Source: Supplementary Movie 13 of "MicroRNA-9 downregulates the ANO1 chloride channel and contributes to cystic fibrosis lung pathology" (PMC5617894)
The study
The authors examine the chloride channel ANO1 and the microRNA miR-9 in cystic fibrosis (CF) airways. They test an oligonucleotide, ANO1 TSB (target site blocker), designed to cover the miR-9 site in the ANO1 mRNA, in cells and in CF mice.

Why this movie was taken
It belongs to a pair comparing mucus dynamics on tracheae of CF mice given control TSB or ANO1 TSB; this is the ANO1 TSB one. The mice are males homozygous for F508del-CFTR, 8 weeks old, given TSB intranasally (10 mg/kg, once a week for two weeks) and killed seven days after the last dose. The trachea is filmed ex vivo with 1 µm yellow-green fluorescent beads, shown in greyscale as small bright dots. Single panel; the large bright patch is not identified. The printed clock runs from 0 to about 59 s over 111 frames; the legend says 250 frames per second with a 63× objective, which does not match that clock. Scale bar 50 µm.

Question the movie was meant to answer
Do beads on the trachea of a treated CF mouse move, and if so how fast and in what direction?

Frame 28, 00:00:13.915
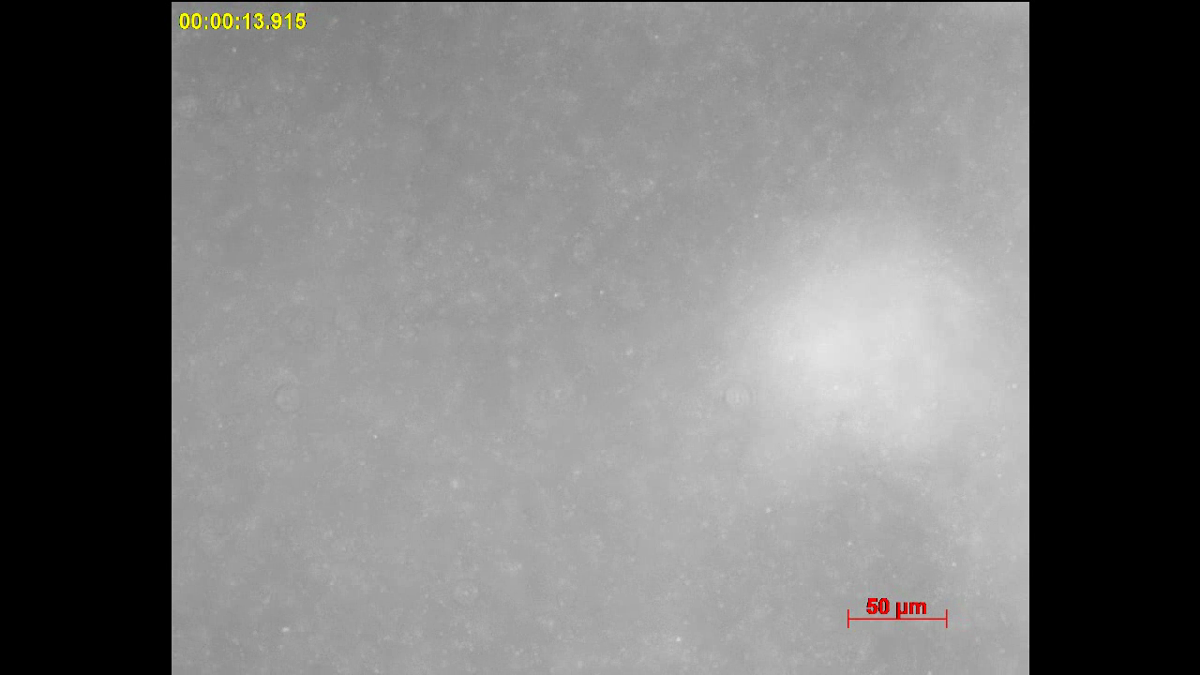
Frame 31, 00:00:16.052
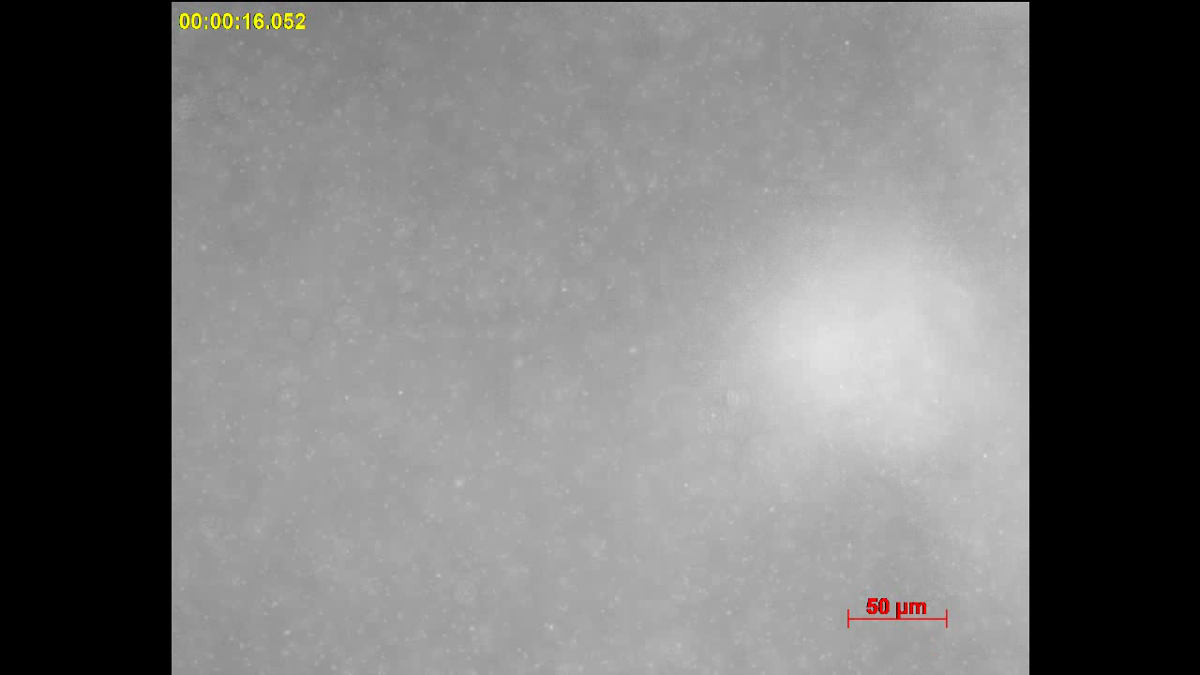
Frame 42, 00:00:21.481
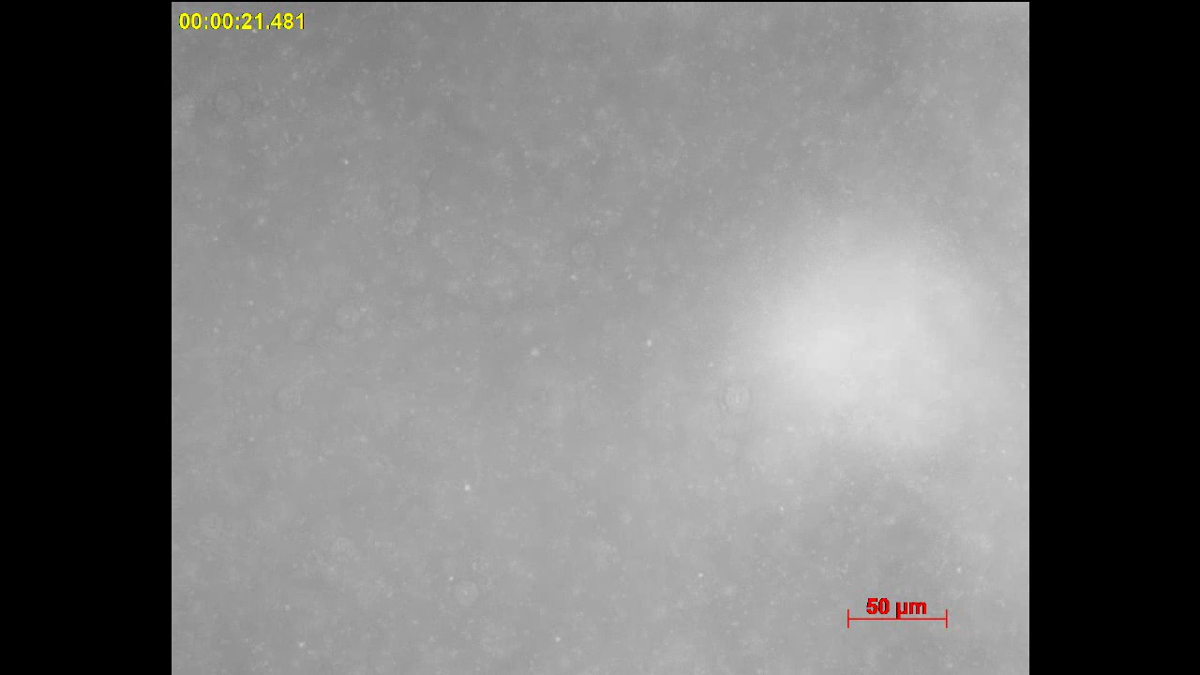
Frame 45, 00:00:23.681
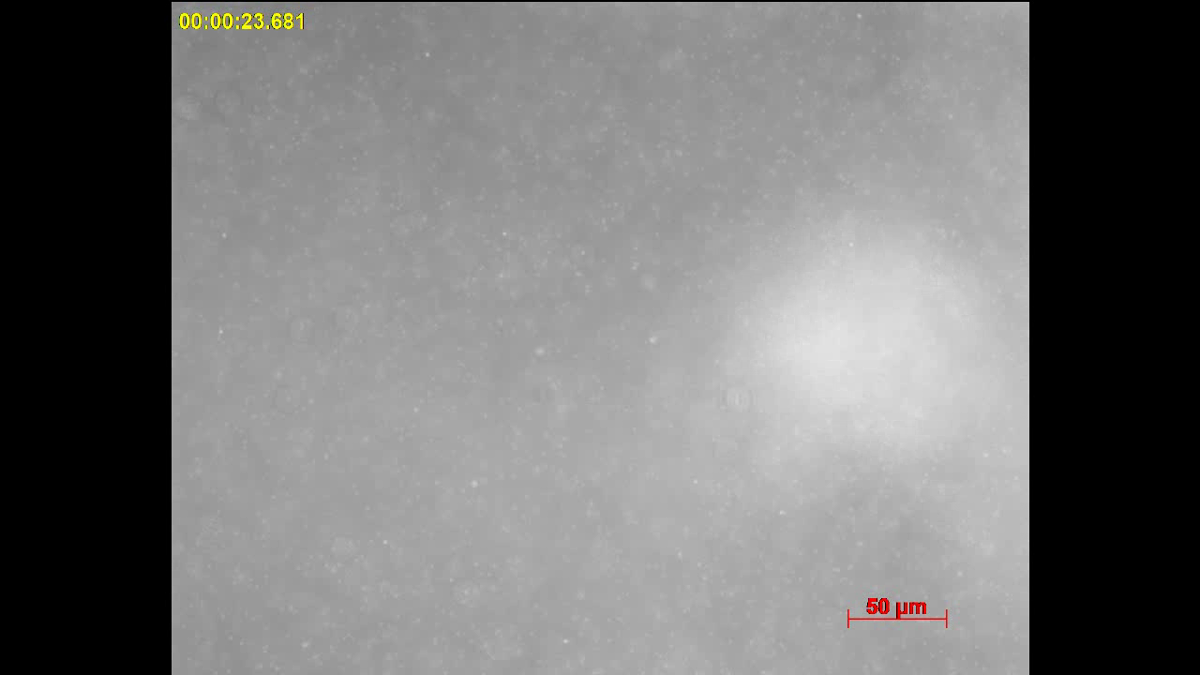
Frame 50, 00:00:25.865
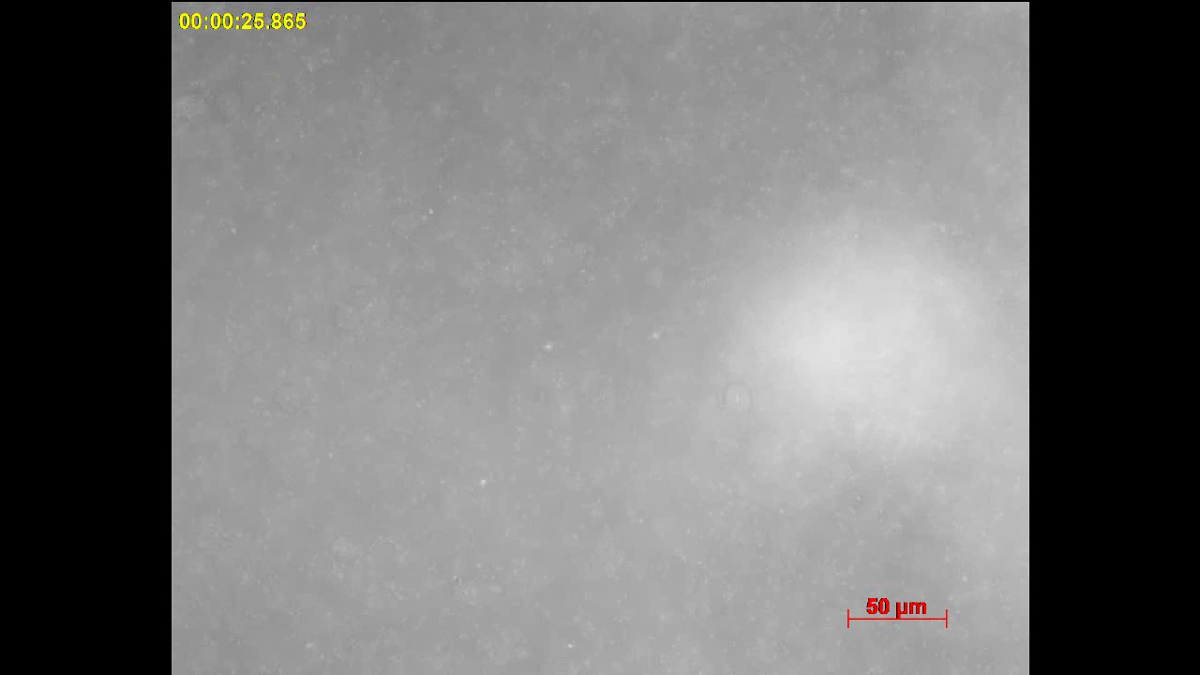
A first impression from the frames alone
The stream may shorten along its path while stretching across it, like flow approaching an obstacle or stagnation line. By my contact-sheet readings, the trailing bead and its neighbour ahead close from about 58 to 50 µm between 13.9 and 59.2 s. The neighbour and the bead above it separate from about 29 to 37 µm between 25.9 and 59.2 s. The trailing bead's heading also tilts further toward the upper edge, from roughly 27 to about 40 degrees off the horizontal. The notes report spreading and a speed gradient but not simultaneous compression along the stream and extension across it. The line dividing the upper and lower branches lies close to the level of the glow. Raised tissue or a mucus mass at the glow, a meniscus, or a recirculating bath could all impose this pattern, whereas simple unidirectional ciliary transport would not. Caution: over these times diffusion alone could change each pair's separation by about 7 to 9 µm, so the two pairs are only suggestive. The beads also do not slow as they near the glow, which weakens the obstacle reading.

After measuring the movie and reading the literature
Beads fan out and slow toward bright patch
In this one film of a mouse windpipe, drifting beads fan out to either side of a line along the lower edge of a bright patch and slow on that side, but the stream spreads sideways far more than it shortens, so fluid probably also moves into the picture from above or below.

The decisive tests of cause (a z-stack, arrested cilia, a sealed chamber, a second treated trachea) cannot be run on this material. What follows describes one film.

Beads do not travel as one parallel stream. They enter from the left and fan out: 581 of 588 tracks above y 440 head up, and 249 of 264 below y 520 head down. The first reader inferred deformation from three bright beads, and tracking confirms their numbers: one pair closes from 58.7 to 49.9 µm, the other opens from 28.2 to 38.1 µm, and the trailing bead's heading steepens from 27 to 48 degrees. Diffusion could produce either change alone, so the whole field is the proper test.

Correlation and independent tracking agree. In the half of the field near the glow, horizontal separations shrink at 3.3±0.4 x10^-3 per s while vertical ones grow at 9.3±0.2. Removing the bright beads changes nothing, and 11 of 11 rows show compression. Windows clear of the glow and all thirds of the movie agree; synthetic beads show the method invents no gradient.

Two parts of the interpretation fail. The stream stretches, not shortens, along the three beads' own path; shortening along the direction of travel is found only on the dividing line (-2.9±0.9). And extension is nearly three times compression, with none upstream. Since water does not expand, fluid must enter the focal plane vertically, which excludes a purely planar split around an obstacle.

The glow's role is uncertain. Beads slow toward it in the dividing band, 49 of 51 tracks, and injected beads are read correctly there. Yet compression also occurs above and below its level, the dividing line follows its lower edge rather than its centre, and the few core tracks still move at 0.7-0.9 µm/s. Control Movie 12 shows a one-sided bend along a bright patch; none of three other movies shows the two-sided fan.

What drives the drift is open. Speeds of 1-2 µm/s are some thirtyfold below those reported on mouse trachea, and beads diffuse almost as in water. A bath current, weak or distant cilia, or both, would fit.

The source paper reports mean speeds only, and no fan or patch in what I opened. Its unit, µm/ms, is nearly a thousandfold above what the clock gives. The nearest paper opened, PMC8008965, maps bead directions on mouse trachea but no fan beside a tissue feature. Diverging flow over uneven tissue is ordinary fluid mechanics; the interest is mainly a caution that mean bead speed here may not measure ciliary transport.

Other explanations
Rivals are not exclusive.

1. Bath circulation (evaporation, lamp heating, meniscus, leftover pipetting flow), glow incidental: about 40%. For: speeds of about 1-2 µm/s against 39-47 µm/s on mouse trachea; apparent D up to about 0.35 µm2/s, near the 0.43 expected for 1 µm spheres in water (Stokes-Einstein), so fluid is water-like; divergence fills most of the field. Against: the slowing on the glow side. Untested.
2. Patchy or misaligned cilia making a diverging current: about 15%. Cilia are not resolved; speeds are far too low unless beads are distant or cilia weak. Untested.
3. Depth effect (tilted tissue, focal plane at different heights in a shear flow): about 30% as a contributor. Fine and coarse structures move alike away from the glow but differ beside it (0.31 against 0.64 µm/s at x 769, y 355). At x 769, y 519, in the slow band, they agree (0.54, 0.58).
4. Diffusion of three beads: rejected for the field (pattern unchanged without them); either pair alone remains explicable by it.
5. Stage drift or analysis bias: under 3%.
6. Deforming mucus gel: unlikely; beads diffuse nearly as in water. Individual bright beads gave lower D (mostly about 0.2 µm2/s), so a somewhat thicker fluid or bead clumps are possible.

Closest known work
Nearest opened: PMC8008965 (passages). Same: fluorescent beads on flattened mouse trachea, with paths and directional coordination; 46.8 µm/s wild type, 22.6 µm/s and poorly coordinated in nNOS knockout. Differs: no velocity gradient or fan beside a tissue feature in the passages read. Left as new: only a measured fan with divergence and slowing beside an unidentified patch, in one film.

- PMC5617894 (source, opened in part): same movie; mean speed only.
- PMC2654158 (opened, passages): beads on submerged mouse trachea, about 39-48 µm/s, no continuous mucus layer; no strain analysis in passages read.
- PMC12779159 (opened, passages): simulated cilia clusters give outward lobes, swirls and vertical transport; a model at smaller scale.
- PMC5510807 (opened, passages): bead speed depends on distance from cilia (0-254 µm/s over 0.3-71 µm), so height alone changes speed.
- PMC9060506, PMC13345036 (search openings only): CF mucus strands and particle size; different phenomenon.

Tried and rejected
- Correlation velocities inside the glow: injected beads not recovered, so unused; tracking passed the same kind of control.
- Shortening along the three beads' own path: rejected, strain along heading is positive.
- Planar, area-conserving stagnation flow: rejected, divergence +6 x10^-3 per s.
- Compression only at the glow's level: rejected, 11 of 11 rows compress.
- Pattern due to the bright beads alone: rejected.
- Change of flow during the movie: none clear.
- 250 frames per second as time base: rejected on diffusion.
- Tracks are missing near left and right borders (noise estimate inflated by black margins); the correlation map covers part of that.
- Movie 12 correlation at different lags disagreed because of stationary beads; tracks used instead.

